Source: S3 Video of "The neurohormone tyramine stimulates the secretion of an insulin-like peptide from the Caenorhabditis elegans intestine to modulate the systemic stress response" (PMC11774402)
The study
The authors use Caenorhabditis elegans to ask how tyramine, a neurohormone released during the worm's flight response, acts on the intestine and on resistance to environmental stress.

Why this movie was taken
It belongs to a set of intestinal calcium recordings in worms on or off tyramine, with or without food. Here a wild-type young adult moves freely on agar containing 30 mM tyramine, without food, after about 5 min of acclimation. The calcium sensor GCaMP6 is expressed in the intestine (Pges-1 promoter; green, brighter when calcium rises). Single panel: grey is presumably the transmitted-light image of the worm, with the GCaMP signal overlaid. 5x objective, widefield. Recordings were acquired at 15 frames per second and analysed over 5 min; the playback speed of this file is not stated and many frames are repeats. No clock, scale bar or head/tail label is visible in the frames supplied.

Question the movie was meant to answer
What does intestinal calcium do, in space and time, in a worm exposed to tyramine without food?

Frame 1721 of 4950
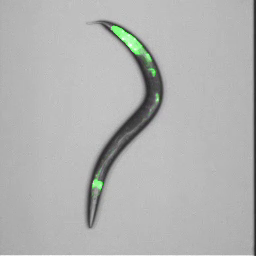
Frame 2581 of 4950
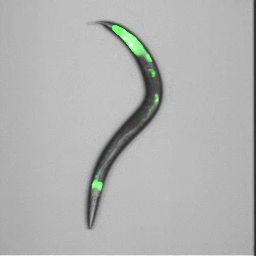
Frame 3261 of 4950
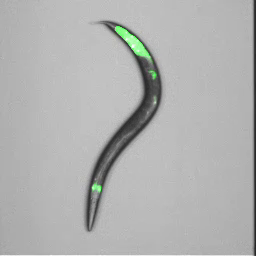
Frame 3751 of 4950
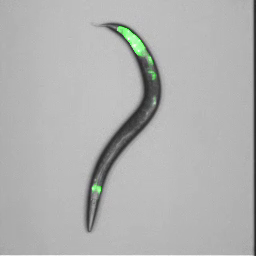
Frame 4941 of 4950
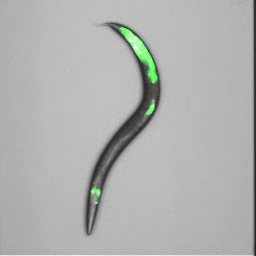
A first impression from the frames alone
Late in the movie the mid-gut brightens on its own between waves, ahead of any wave front. Seen: at comparable times in earlier cycles (2118, 2631, 3145, 3658, 3786) the strip is at its low and the residual signal sits at its posterior end. At 4684 it has separate patches, and by 4812 its anterior part is brighter and larger while the isolated patch behind it is still small. At 4941 it stays bright before the full wave. A small anterior spot is already visible at 4299, and a separate spot lies ahead of the partly filled strip at 4427. Inference: a second, local calcium source or raised resting calcium may be developing in the mid-gut, so waves might later be met from ahead or start outside the posterior cells. Alternative: the worm shifted abruptly near 4126, which could have moved gut from beneath the gonad or into better focus.

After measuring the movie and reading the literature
Mid-gut calcium spot lights before the main wave
Twice in the last minute of a five-minute recording, one small patch in the middle of a tyramine-treated worm's gut lit up before the tail-to-head calcium wave reached it, an occasional local event also seen before some waves in another tyramine-treated worm from the same paper.

The two tests that would settle this, a calcium-insensitive marker in the same pixels and unthresholded fluorescence, cannot be run on this movie. What follows is what the displayed signal supports.

The intestine of C. elegans normally fires a calcium wave that starts near the tail and runs to the head. The source paper reports that tyramine often replaces this with frequent waves starting at several places. S3 shows one worm on tyramine without food that kept the ordinary rhythm: nine main waves, at intervals that lengthen from about 400 to 550 frames.

The first reader noticed that the mid-gut brightens ahead of the wave late in the movie. It does, in one of eight complete intervals and again in the cut-off last one. One hundred frames before the peak, the middle of the visible strip measured 0-6 for waves 2-8 and 100 for wave 9, and it led its neighbours by about 5 s. In the last interval it fell to 52 and climbed to 131 while the strip's posterior end kept falling. That second event is less isolated, because the adjoining gut also stayed partly bright.

The worm's jump near frame 4126 did not directly uncover the patch: it was lowest after the jump, and the outline was still during both rises. Transmitted light did rise slightly in the second event, at a neighbour too, so a small optical change remains possible. A ripple from behind could have triggered the first event. It cannot easily explain the second, where the patch was bright before the ripple came, and earlier ripples left no patch. Weaker rises in earlier cycles may be hidden by the display threshold.

A second wave source is not shown: neither of the two patches launched a wave within the recording, and wave 9 passed with normal timing. The spot ahead of the front at 4427 also fails as a novelty, since the strip's tip leads in several earlier waves.

Other movies make the event ordinary. The tyra-3 worm on tyramine shows a lone mid-gut patch before three of its eight waves, all early, and the paper's intensity kymograph, apparently of that worm, carries a faint precursor. In that worm the patch needed neither TYRA-3 nor late exposure. No such patch preceded four tested waves without tyramine or, by eye, two in the itr-1 worm. These are single worms, so neither tyramine nor the IP3 receptor is shown to be the cause. Mid-gut initiation is known in egl-8 mutants.

I conclude that the brightening is real, most likely a local calcium rise, and a small undescribed instance of behaviour the paper already reports.

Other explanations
1. A posterior ripple relayed through dark, gonad-covered gut, about 15%. For: in cycle 9 a ripple filled 62-67 and raised 72-78 from 72 to 134 (4240-4294) just before the patch's main rise, so event 1 fits a relay. Against: before waves 5-8, 72-78 read 156, 144, 121 and 140 while the patch read 0-4. In event 2 the patch reached 121 by 4780 while 62-67 was at 4 and 72-78 was falling. Locality is thus supported against this rival in 1 of 2 events.

2. Posture, focus or uncovering of gut, about 10%. For: both events follow the ~4126 jump, and red (transmitted) level rose slightly during event 2, 100.5 to 102.2 at the patch and 99.9 to 101.7 at 120-125, where there was little green. Against: waves themselves raise red at the patch by about 2-3, the outline is static, and the patch rose, fell and rose again.

3. Display or compression, about 5%. The overlay is thresholded, and residual green drops in steps about 450 frames apart, consistent with keyframes. Neither explains a rise over many frames away from those steps, but weaker rises in earlier cycles may be hidden; only the visible size is known to have increased.

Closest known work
Nearest: PMC11774402 (source, opened). Same: wave initiation at several gut sites under tyramine. Differs: there frequent or continual; here a lone patch in an otherwise rhythmic worm. Left as new: only this undescribed instance.
PMC4657007 (opened): states that egl-8 (PLC-beta) mutant waves 'sometimes initiate in the middle of the intestine and/or propagate rearward', and that inx-16 waves can be misdirected. Differs: mutants, no tyramine, and whole waves rather than a patch that stays local.
PMC2409367 (opened): cites waves travelling in the opposite direction (its reference 8, Nehrke 2008, which I did not open).
PMC9374441 (opened): waves start in posterior cells; no lone mid-gut patch in the passages read.
PMC3720247 (search result only): anterior-to-posterior calcium-propagated intestinal cell death, a different process.

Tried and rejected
Direct uncovering by the posture jump: not supported, edge and tip tracking sees the jump but no movement during either rise. Phase correlation missed the visible jump and interior template matching gave inconsistent shifts for it, so neither is used. Relay of a single posterior ripple: contradicted in event 2, not excluded in event 1. Transmitted-light check: a small rise in event 2 also at a neighbour without much green, so not a clean negative. Effect on the next wave: none measurable. The 4427 spot as a new event: rejected. Progressive change under tyramine: S4 goes the other way. A fixed automatic window for all movies caught ordinary wave fronts at its edges in S4 and S5, so those values were judged against the kymograph.

